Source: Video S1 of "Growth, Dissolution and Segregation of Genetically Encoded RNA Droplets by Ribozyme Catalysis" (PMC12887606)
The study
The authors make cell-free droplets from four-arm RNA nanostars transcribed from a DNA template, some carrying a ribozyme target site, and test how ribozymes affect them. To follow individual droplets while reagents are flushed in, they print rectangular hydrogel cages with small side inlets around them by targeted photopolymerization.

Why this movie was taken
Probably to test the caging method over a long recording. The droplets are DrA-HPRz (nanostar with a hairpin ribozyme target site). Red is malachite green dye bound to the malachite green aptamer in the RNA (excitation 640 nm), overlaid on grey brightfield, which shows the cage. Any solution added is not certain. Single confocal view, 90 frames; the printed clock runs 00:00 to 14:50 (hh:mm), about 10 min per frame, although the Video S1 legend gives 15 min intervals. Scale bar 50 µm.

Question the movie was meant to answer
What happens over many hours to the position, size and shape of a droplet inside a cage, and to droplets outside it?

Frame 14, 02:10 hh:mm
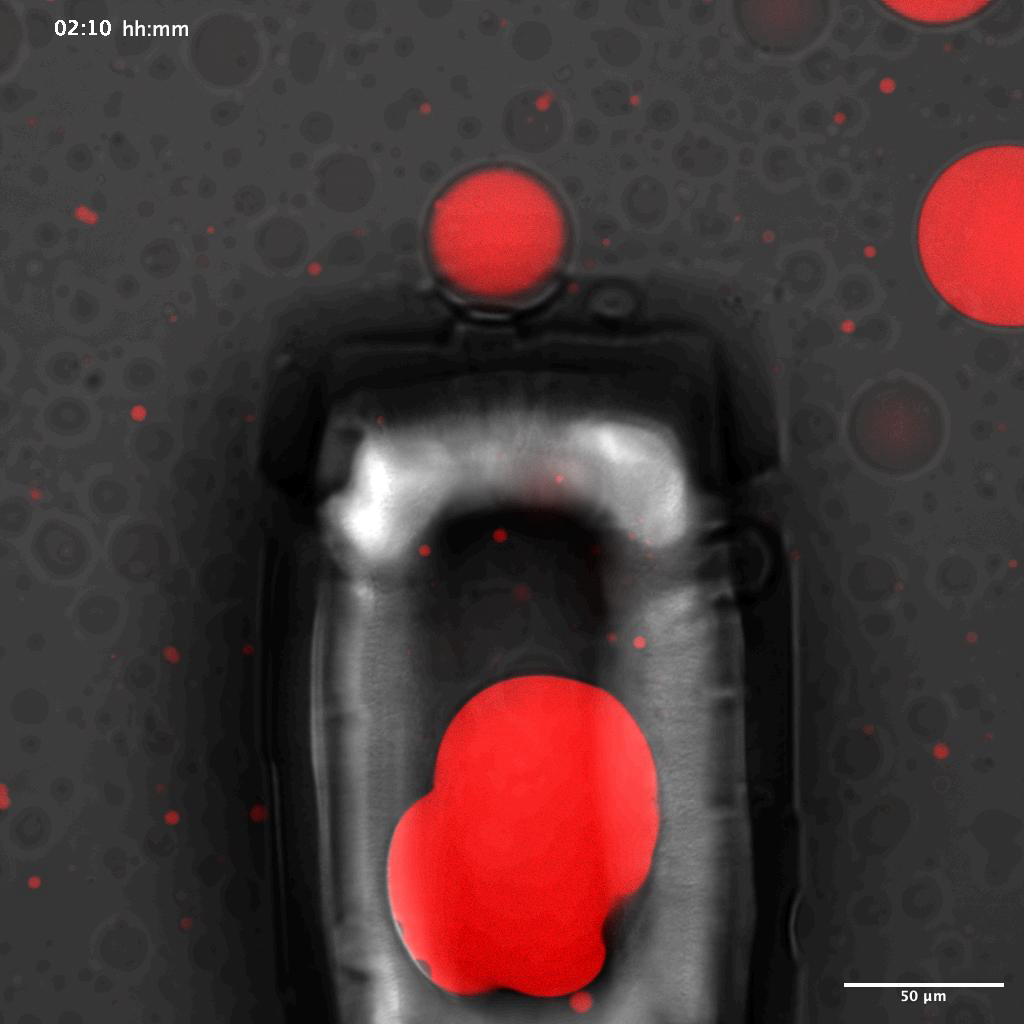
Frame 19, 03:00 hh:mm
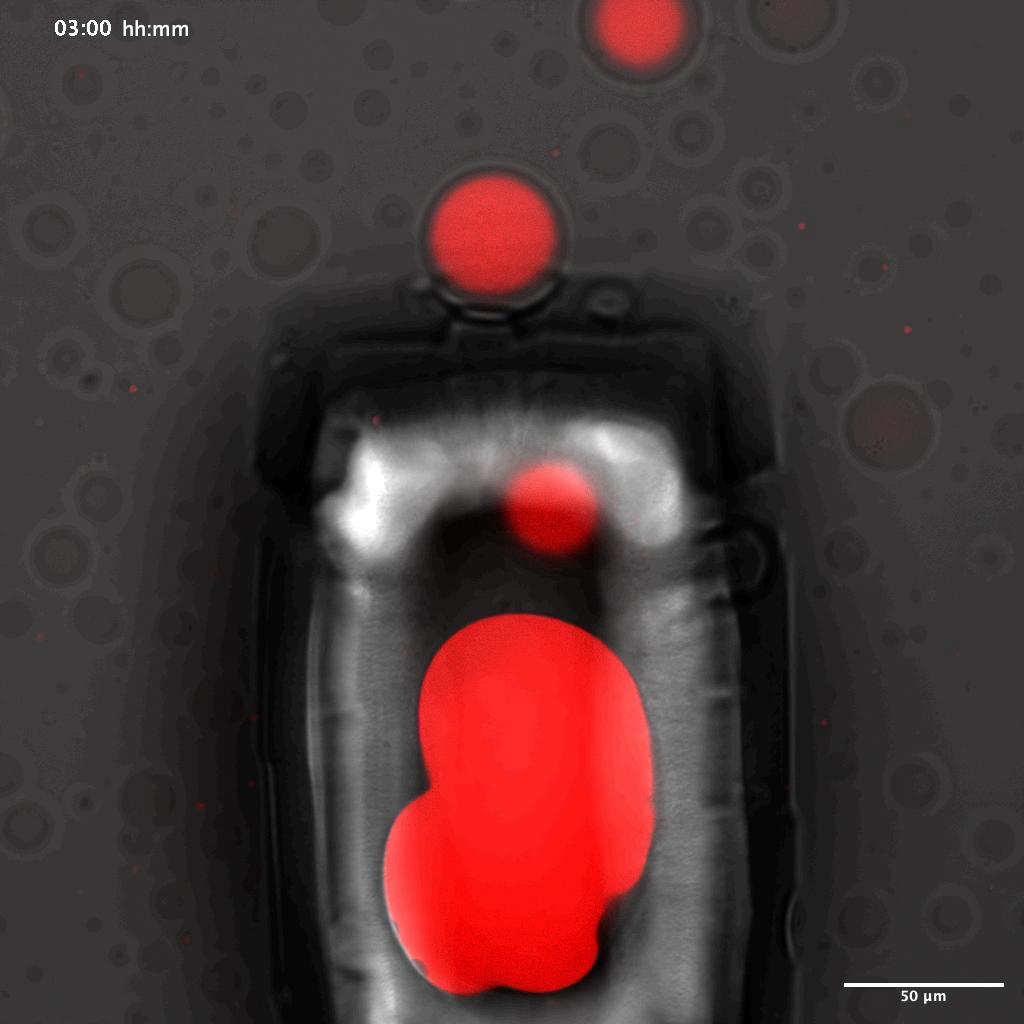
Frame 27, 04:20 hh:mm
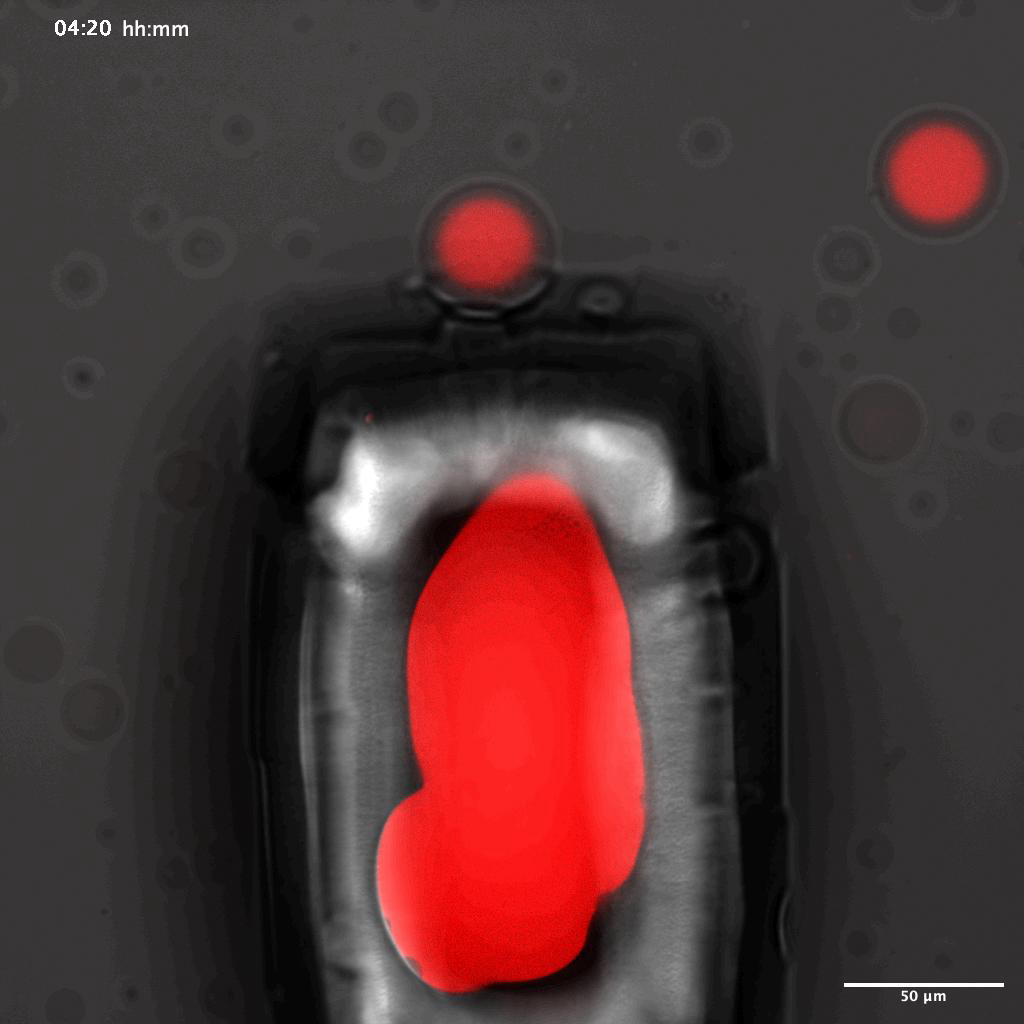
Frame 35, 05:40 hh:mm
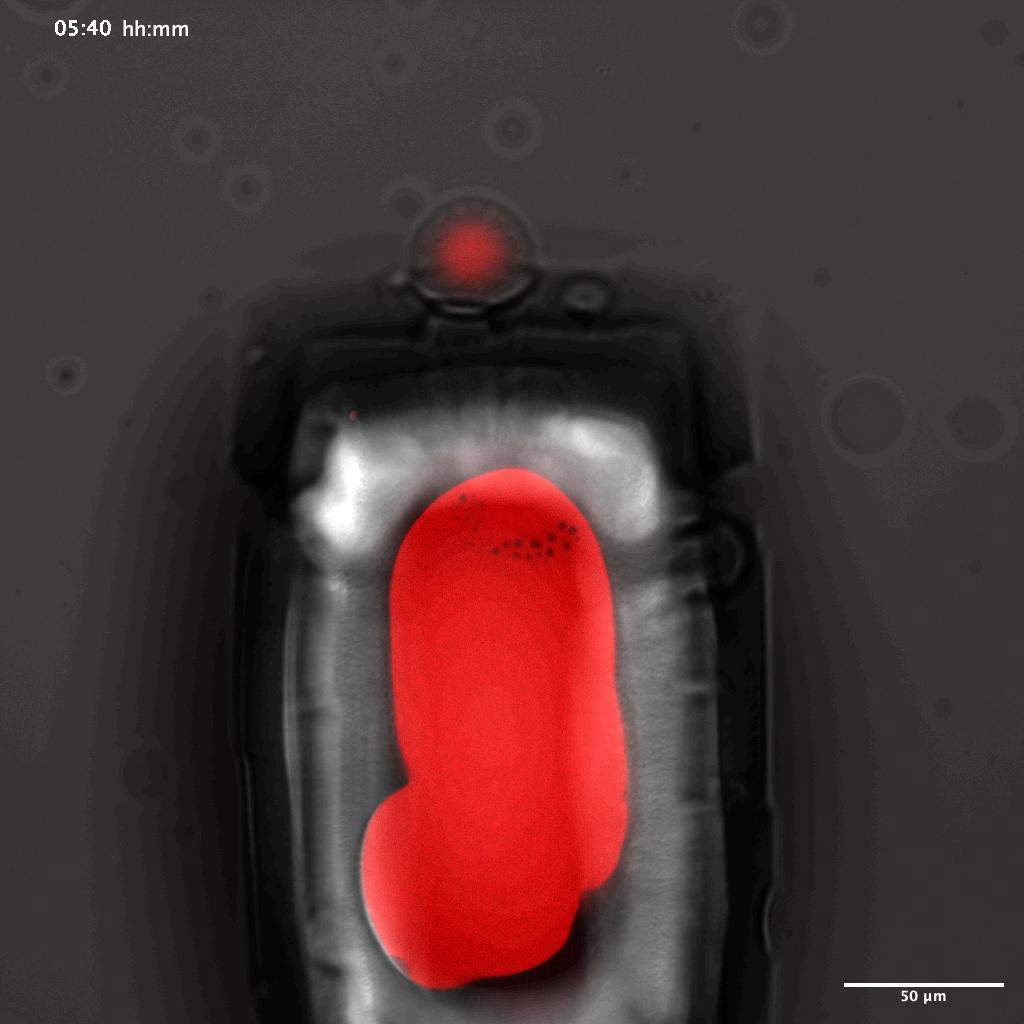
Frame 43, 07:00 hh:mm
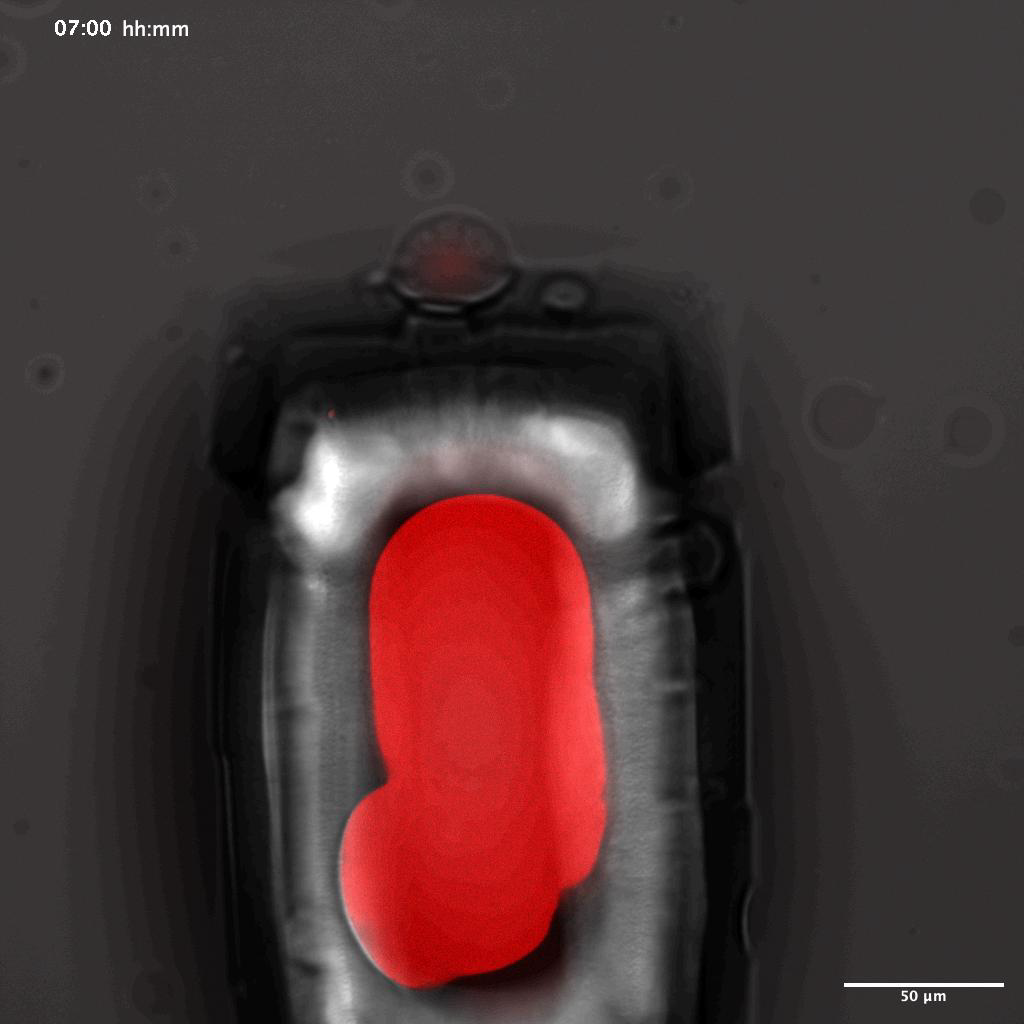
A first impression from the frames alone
The condensate shrinks back through nearly the same lobed outline it had while growing. Seen: at 02:10 the body is about 100 µm long and 84 µm wide, with a rounded upper part, a side notch and a stepped opposite flank. At 14:50, after reaching about 163 µm, it is about 103 µm long and 84 µm wide, with almost the same upper part, notch and flank. Only the base differs clearly, being lobed early and smooth late. Known: this fluid rounds freely, since the merged droplet outside became nearly circular in about an hour. Inference: cage geometry and wetting may set the shape for a given amount of RNA, so the outline is close to a constrained capillary equilibrium and not a record of fusions or random pinning. That would make length a usable gauge of RNA content here. It also questions the idea that the free-end retreat needs chemically selective erosion: a body held by the walls would shorten at its free end wherever RNA was lost.

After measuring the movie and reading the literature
Caged RNA droplet shrinks back along its walls
In one movie, an RNA droplet that grew and then shrank in a gel cage returned through nearly the same outline, probably because the gel had set around part of the original droplet and its free end keeps a simple rounded cap.

Three tests that the wider claims need could not be run: depth stacks, a capillary model, and a second droplet filling its cage. What follows is one droplet in one movie.

After removing about 100 pixels of drift, the droplet does shrink back through nearly the outline it had while growing. At equal area, outlines from frames 14-25 overlap by 90-95% with later ones. Matched by tip position, the free cap agrees within 0.62 µm in 7 of 11 growth frames and differs by 1.0-1.9 µm in the other four, which follow a fusion. The walls differ by 0.6-1.6 µm, more than the 0.3-0.5 µm between adjacent frames, and the lower right by 3-4 µm. Similar is right; identical is not.

Much of the likeness has an ordinary cause. The left lobe is part of the starting droplet, which already reaches about 13 µm past the straight wall line, and its arc stays about 1 µm from that first circle for hours. The notch appears as new material outgrows this pocket. In S2 an arc remains in the wall after the RNA is gone, lying visually on the frame-1 droplet edge, and in S3 a ring outlasts its red contents: 2 of 4 other movies. Gel precursor surrounds the droplets during printing. I infer casting, but a later imprint is not excluded. Against a perfect cast, the arc's own fitted radius rises from 37.7 to about 40-42 µm. Casting does not explain the right flank, which the droplet reached only after growing for about 90 minutes.

The free end is more informative. Its radius is 33-36 µm in both phases, near the channel half-width of 34.7 µm, and fusion bumps fade in about 40 minutes against a nine-hour retreat. This suggests a relaxed cap with little hysteresis; contact angle was not measured. A wall-held body would shorten at its free end wherever RNA was lost, so retreat alone does not show selective erosion, nor exclude it, since labelled ribozyme enters from the edge.

Length as a gauge of RNA is not established: area at equal tip differs by 2-6%, displayed fluorescence falls by about a third or more, and depth is unknown. The nearest outside paper opened, PMC11733949, warns that wetting and swelling complicate condensate volume.

The parts of the source paper that I read report size, not outlines or casting; several supplementary figures, including S1 and S10, were not opened. What is left as new is a modest caution about caged droplets.

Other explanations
1. Volume alone fixes the whole outline (the reader's full claim, about 15%). For: caps and walls nearly match. Against: the base differs by 2-4 µm between phases.

2. Pinning holds the outline (about 15% for the lobe, notch and step; under 10% for the free end). For: notch and step stay put. Against at the free end: the cap keeps its radius as it advances and recedes.

3. Elastic shape memory (under 5%). Against: fusion bumps smooth out in about 40 min.

4. Drift or threshold artefact (under 5% overall). Against: registration to 1 px and the outline in the green channel. It does affect the late left pocket.

5. The pocket existed before or was pressed into soft gel, not cast (about 20%). The S2 arc and S3 ring fit casting, but a later imprint is not excluded; S2's droplet also swells before dissolving.

6. Right flank: filling a gap or pushing gel aside. Cannot be told from these data.

7. Selective loss at the free end: neither needed nor excluded. Labelled ribozyme enters from the edge.

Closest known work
PMC12887606 (opened): same method and most likely the same movie; size over time only. Left as new: outline comparison and the cast pocket.

PMC11733949 (opened in passages): nearest outside paper opened. Condensate volume is hard to get by confocal when droplets wet surfaces, and condensates can swell or shrink. Same caution on size as content; no cage or reversal.

PMC9106735 (abstract only): non-wetting droplets shaped by confinement; different liquid and surface.

PMC13297822 (abstract only): removable microspheres leave pores in gel; deliberate templating.

PMC8514506 (abstract only): condensate fusion relaxation.

The few searches made found no growth-against-shrinkage outline comparison; that is not proof of absence.

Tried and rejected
Equal-area matching alone was rejected as the main test because the base shifts the tip; tip matching was added, though it favours agreement at the apex. Frames 11-14 were left out of the tip count because shrinkage never returns to their tip position (mismatch up to 35 px). Frames 26-36 were left out because a second droplet fuses and the cap meets the end wall; cap residual there reaches 0.8 µm. Calling frames 15, 16 and 21-25 relaxed was decided after seeing the data, so the 4 of 11 less matching frames are reported too. Brightness as an RNA measure was rejected (clipping, unknown dye change). S1 outside droplets take many hours to round, so rounding in about an hour is not general.

